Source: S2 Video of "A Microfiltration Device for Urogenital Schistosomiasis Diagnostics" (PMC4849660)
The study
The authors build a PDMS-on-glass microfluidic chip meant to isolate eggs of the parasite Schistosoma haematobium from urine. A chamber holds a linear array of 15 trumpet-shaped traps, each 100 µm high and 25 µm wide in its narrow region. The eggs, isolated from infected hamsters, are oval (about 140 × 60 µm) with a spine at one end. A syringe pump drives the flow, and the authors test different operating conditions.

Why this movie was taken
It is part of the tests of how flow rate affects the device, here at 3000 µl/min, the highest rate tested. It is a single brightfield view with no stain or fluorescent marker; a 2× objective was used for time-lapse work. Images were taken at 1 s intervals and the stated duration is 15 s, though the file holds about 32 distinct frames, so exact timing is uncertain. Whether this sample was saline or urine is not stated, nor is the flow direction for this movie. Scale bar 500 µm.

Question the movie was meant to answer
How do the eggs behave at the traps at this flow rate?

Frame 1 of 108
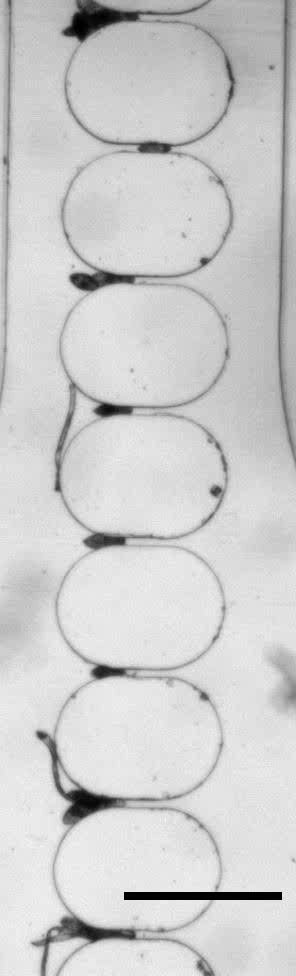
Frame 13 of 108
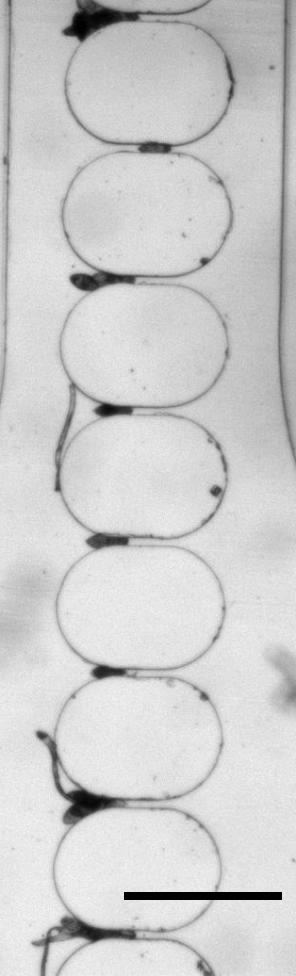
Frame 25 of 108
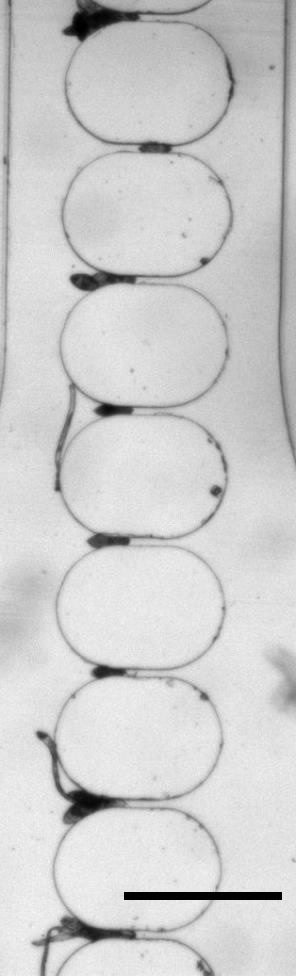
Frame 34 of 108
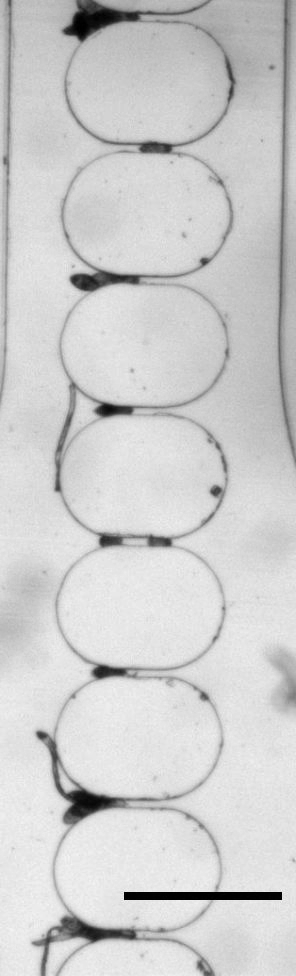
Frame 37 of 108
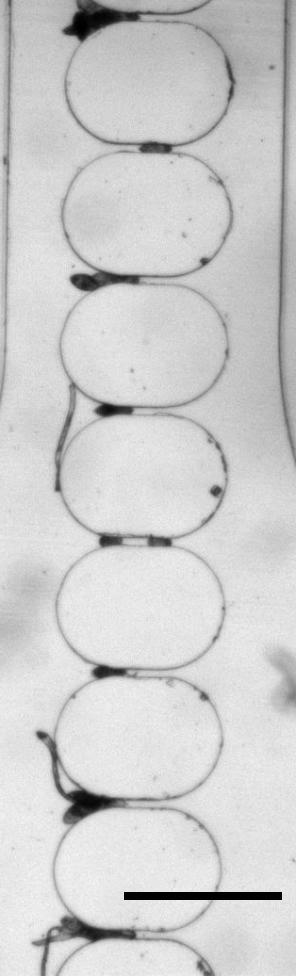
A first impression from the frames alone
Speeding-up slip before an egg is lost, with no visible push from the egg behind. Frames: the leading egg's front advances by about 1, 2, 4 and then 8 µm per exposure. It is gone by frame 43 and its follower has moved up into the mouth. The follower stays put while the front speeds up, so the runaway is not obviously driven by pushing from behind. Inference: resistance falls as the egg goes in. Wall contact may shrink once the midbody passes, or the shell may soften. Passage itself was not caught, and the smallest steps are near the image resolution. A measurable speed-up could warn of trap failure and set a safe run time.

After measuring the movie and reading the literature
One trapped parasite egg sped up before slipping
At the highest flow rate, one trapped schistosome egg crept into its narrow slot faster and faster over about five exposures and then vanished while the egg behind it stayed still, but of four trackable departures in this movie only two sped up first, so speeding up is not a dependable warning.

Of four trackable departures of eggs or egg bodies in this movie, two sped up first and two did not. The claim is therefore kept for one egg, with weak support from a second.

The suction at 3000 ul/min pulls Schistosoma haematobium eggs into slots narrower than they are. The file holds about twelve real exposures, each repeated about eight times with codec refreshes. Two tracking methods agree that the reported egg's front advanced about 1, 1, 2, 4 and 7 um per exposure, with drift at most 0.05 px. By frame 43 it is gone and another egg sits in the mouth.

The egg behind is not a visible ram: its rear moved under 1 um in total and the seam stayed still. A pump surge is unlikely, since eggs in neighbouring traps show no matching rise. Among six held bodies, none rose by more than about 1 um. At 300 ul/min nothing was released and eggs moved 2 um or less.

The evidence against is substantial. In trap 4, body A went 4.9, 4.3, 3.8, 5.1 um and jumped with no run-up; a body parked at the exit was still for five exposures and then gone. Egg B rose from about 5.5 to 8.2 um, but its 19.8 um step came as a new egg arrived. An egg in trap 1 moved 5-7 um per exposure and was held. Darkness in trap 4 was nearly conserved when A moved (461 before, 435 after), so A was probably two overlapping bodies or split, and the trap 4 events are not independent.

What is seen is a local speed-up. The cause is untested: pressure, force and stiffness were not measured, and the passage falls between exposures. Falling resistance as the widest part clears the mouth is the best reading for this egg; softening or contents sliding in the shell cannot be separated.

The paper reports slipping and about 83% efficiency, and says rigid eggs are unlikely to deform, but gives no position or speed before loss in the text or figures opened. The nearest known result is microcapsules of similar size that linger at a throat and are then quickly expelled. What remains new is this behaviour in one or two schistosome eggs; the literature search was limited.

Verdict: observation confirmed, mechanism only partly supported, and a modest case of known constriction mechanics.

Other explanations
1) Pump surge: against, since traps 1, 3, 5, 7 and A show no matching acceleration. About 7%. A pressure log would settle it and does not exist.
2) Local pressure redistribution: A left its mouth in the same interval as the reported egg's last step, but the rise to 4.4 um came earlier. About 8%.
3) Push or sealing by the follower: it did not advance as a ram, but its front is partly hidden and it could transmit fluid pressure; untested. About 7%. For egg B a new arrival did coincide with the largest step.
4) Softening, shell damage or contents sliding inside the shell: not separable at 2x. About 7%.
5) Artefact of codec, drift or duplicated frames: two tracking methods agree and drift is at most 0.05 px. About 1%.

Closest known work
NEAREST: PMC8032800 (opened). Shelled microcapsules 109-175 um across at fixed flow; tip position is plotted, a 144 um capsule stays about 26 s near the throat while inlet pressure grows, then is 'quickly expelled'. Same: slow squeeze, stretching, fast release. Differs: synthetic capsule, measured pressure, no egg, no follower. LEFT AS NEW: only the measured run-up in one schistosome egg (weaker in a second), with a motionless follower.
PMC5605504 (opened passages): capsules dislodge at a critical pressure.
PMC10538085 (opened passages): critical pressure for tumour cells to escape pillar traps.
PMC10786721 (opened passages): cancer-cell entry time into constrictions.
PMC10673488 (opened passages): droplet transit theory.
PMC12943404 (opened passages): later Schistosoma urine chip; particle loss from fluid shifts, no squeeze dynamics in the passages read.
PMC4849660: source, opened.

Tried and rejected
AGAINST THE READING: A and the parked body left with no speed-up; B's largest step coincides with an arrival; trap 1's second egg advanced 5-7 um per exposure without being lost, so absolute speed does not predict loss; A's departure coincides in time with the reported egg's last step.
IDENTITY OF A: integrated darkness in trap 4 was 461 before A left and 247 + 186 + 2 = 435 after, with a slow decline beforehand. So the dark material is nearly conserved: the 'one egg' A was probably two overlapping bodies, or split, with the front part jumping to the exit, rather than A lost and a new egg arriving. These are not distinguished. A is therefore a departure from the mouth, not a loss from the slot, and B may be A's rear part. The four departures are then not independent.
My first template run had a start-value bug and was discarded for a check. Threshold tracking was too noisy in traps 3 and 5. The leader's rear shell could not be tracked. CANNOT BE RUN: pressure log, high-speed frames, comparison of mature, immature and fixed eggs.

